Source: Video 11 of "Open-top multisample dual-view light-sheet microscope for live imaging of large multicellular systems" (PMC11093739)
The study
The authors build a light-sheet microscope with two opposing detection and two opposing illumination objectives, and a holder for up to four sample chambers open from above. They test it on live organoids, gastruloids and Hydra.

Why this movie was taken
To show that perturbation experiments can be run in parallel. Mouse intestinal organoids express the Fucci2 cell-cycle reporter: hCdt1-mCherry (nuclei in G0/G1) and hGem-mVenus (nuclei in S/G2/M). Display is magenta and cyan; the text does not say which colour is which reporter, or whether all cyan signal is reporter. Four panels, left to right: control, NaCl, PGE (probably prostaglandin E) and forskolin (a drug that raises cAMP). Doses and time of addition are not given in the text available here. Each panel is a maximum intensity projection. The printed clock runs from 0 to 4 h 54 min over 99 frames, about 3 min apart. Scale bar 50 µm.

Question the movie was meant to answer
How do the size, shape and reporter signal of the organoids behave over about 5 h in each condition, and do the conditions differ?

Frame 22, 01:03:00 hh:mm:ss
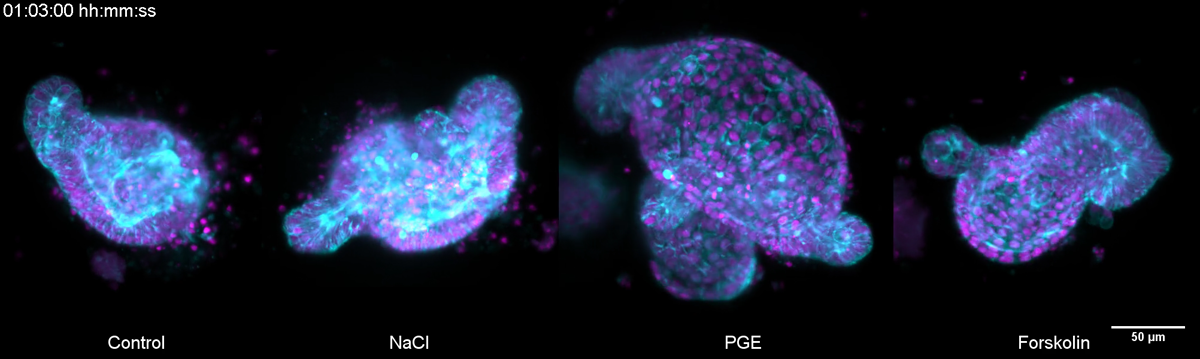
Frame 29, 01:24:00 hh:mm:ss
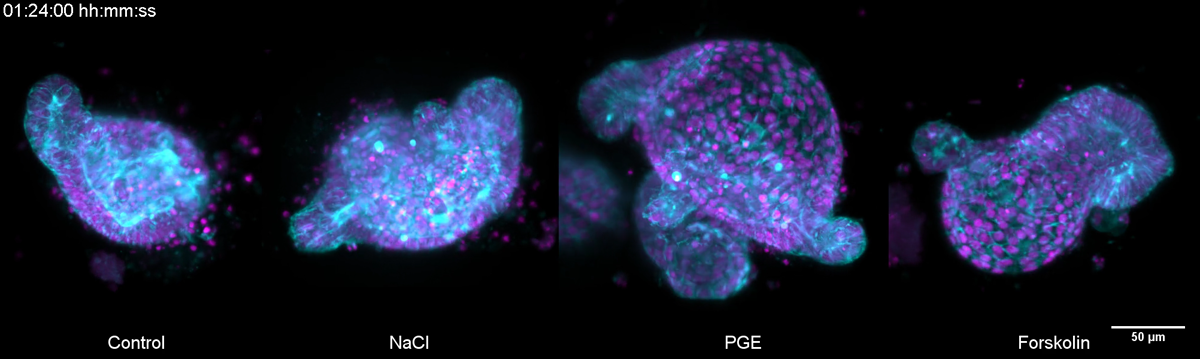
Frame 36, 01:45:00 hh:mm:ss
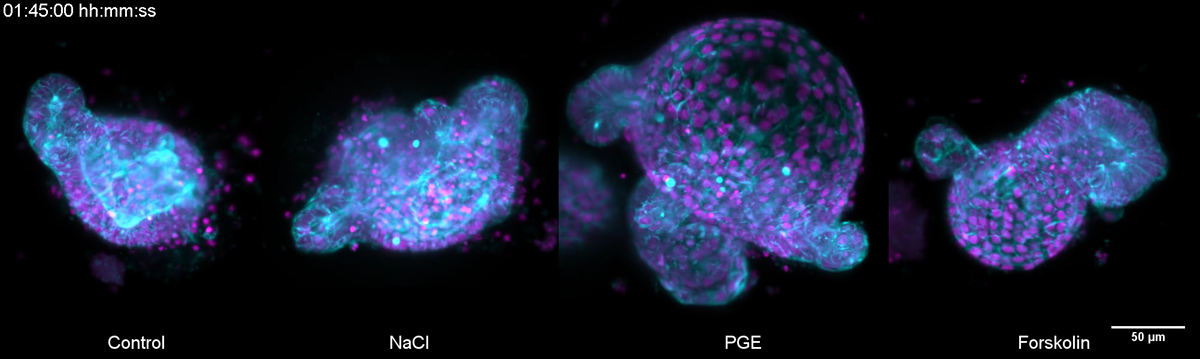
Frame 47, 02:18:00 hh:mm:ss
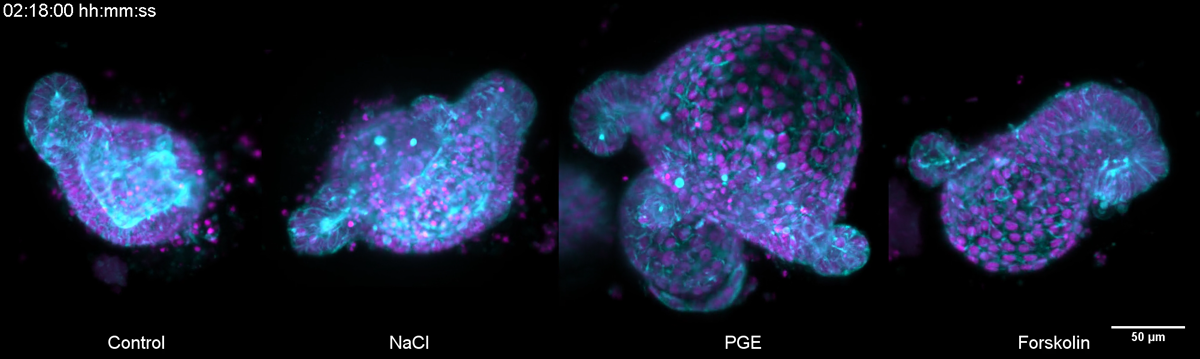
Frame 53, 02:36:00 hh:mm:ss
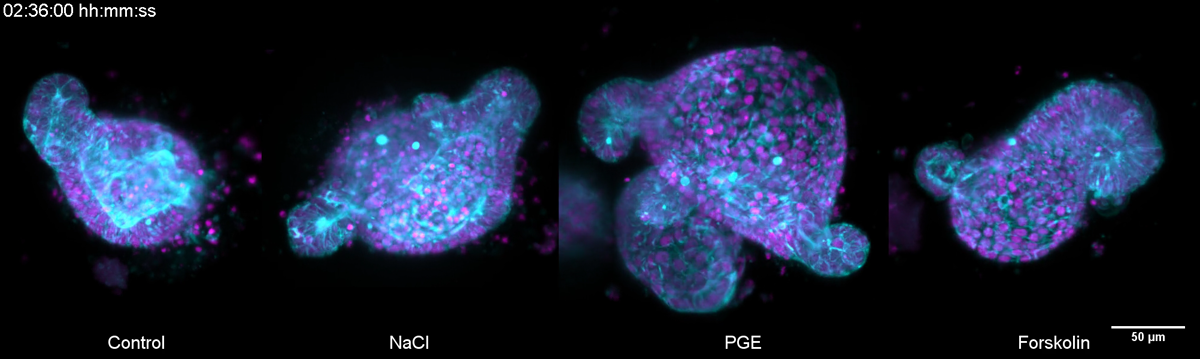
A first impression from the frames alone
Nucleus-free material recurs outside one wall patch just as the lumen drops. Seen: a faint bulge stands outside this wall at 1:24. A granular mass occupies the space the wall vacated at 1:51 and persists to about 2:00. A nucleus-poor thin rim lies nearby from 2:18 to 2:36. Inference: one weak site vents luminal contents and reseals within minutes without permanent loss of sealing. Later drops show no expelled material, so the luminal contents may have been used up or the exit may have moved out of view.

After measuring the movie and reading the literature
Nucleus-free bulge appears as a gut organoid deflates
In one prostaglandin-treated mouse gut organoid, two of seven sudden deflations left a nucleus-free bulge outside one part of the wall, but the projected movie cannot tell whether this is slack, thin wall or leaked contents.

What cannot be settled comes first: a projection with nuclear reporters cannot show whether the wall opens, so venting and resealing remain untested.

Prostaglandin drives fluid into the lumen of gut epithelium. This organoid swells from about 0:36, then falls and refills repeatedly, while the control stays flat. I counted seven drops of at least 5% in wall radius. A nucleus-free bulge appears with the drop in two of seven (f27-29 and f37-38), a rim is present before or at the start in two (f46-49 and f52-54), and nothing is seen in three. Only f37-38 clearly exceeds step-to-step scatter.

At f38 the gap between nuclei and green edge goes from 8 to 19 px in 3 min and shrinks over the next 15 min; neighbouring sectors stay low. The mass is about 32 x 15 µm with little red signal. It does not sit at the old wall line, since its outer edge came in too. At f52 the rim is already 21 px wide, and it is gone after the drop: the reverse order to the first reader's account.

Two readings stay close. For slack, thin wall or film (45%): a second contour at f37, rim growth before f53, and a texture that holds for 9 min. For vented contents (35%): the mass moves with outside debris rather than wall nuclei at f38-39, luminal signal in these reporter organoids is cyan in the authors' own figure, and a faint cloud appears beside the mass only after f38 and fades over about 25 min. The cloud occurs at one drop of seven.

The liver movie helps less than I first wrote. A thin nucleus-poor patch is clear before 5 of 16 drops, but no mass remains outside after any of the 16. It supports stretched weak-looking wall as a real thing in another organoid type, not the f38 mass.

The source paper reports only rapid inflation and contraction; Fig. 1 and Extended Data Fig. 6 show other samples. The nearest paper opened describes inflate-collapse cycles in pancreas organoids with assumed rupture. A paper on inflation-collapse in intestinal organoids, PMC8419000, could not be opened and may already cover this. What is left is one local event in one organoid, worth checking in the stacks at f36-42.

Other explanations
1. Vented luminal contents (35%). For: bulge arises with drops 1 and 2; mass near-still while the wall advances; cyan, nucleus-poor, like luminal signal in Fig. 1g,h; a diffuse cloud beside it only after f38, fading over about 25 min from f38. Against: stable texture and sharp edge; 3 of 7 drops show nothing; cloud in 1 of 7; rim before the drop at f52; no opening visible.
2. Basement membrane or matrix film, or a basal bleb, pulled off the retreating wall (17%). For: moves with matrix debris at f38-39; a thin bleb exists in forskolin. Against: merges with the wall on refilling.
3. Artefact or another object in projection (3%). Against: control sectors flat; space dark before swelling; onset in one frame with the drop.
Chance that two post-drop events share one place: angles 54-56 and 50-52 deg in the lab frame, but the wall was not tracked as material, so 'same patch' is not shown.

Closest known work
PMC7903752 (opened, keyword passages): nearest paper opened. Pancreas organoids inflate and suddenly collapse; rupture with outflow is assumed in its model. Left as new here: a local nucleus-free bulge at 2 of 7 collapses.
PMC11999871 (opened, keyword passages): PGE inflates intestinal organoids; volume later falls in some (after 12-24 h) despite PGE. No venting in passages read.
PMC13518819 (opened, keyword passages): goblet cells fracture tight junctions between enterocytes. A possible weak point, not lumen collapse.
PMC5101536 (opened, keyword passage): some human intestinal organoids collapse after forskolin.
PMC10690596 (abstract only): pressurised epithelial domes.
PMC8419000, 'Inflation-collapse dynamics drive patterning and morphogenesis in intestinal organoids' (cited in PMC11999871): could not be opened. By title the closest, so novelty is uncertain.

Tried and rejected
Splicing: none. Recurrent venting: rejected as a general rule, since 3 of 7 drops show no gap change beyond 6 px and the cloud occurs once. My earlier wording that the patch recurs through successive collapses, and that the liver movie repeats the effect, was too wide: liver 5 of 16 pre-drop, 0 of 16 post-drop. Uncovered debris: explains the red specks, but the mass area was dark before swelling. Gap values near the frame top at f36-37 discarded, including 49 px at 64 deg. Liver rim gap was not measured by number; counts are by eye. Early liver area steps not checked.

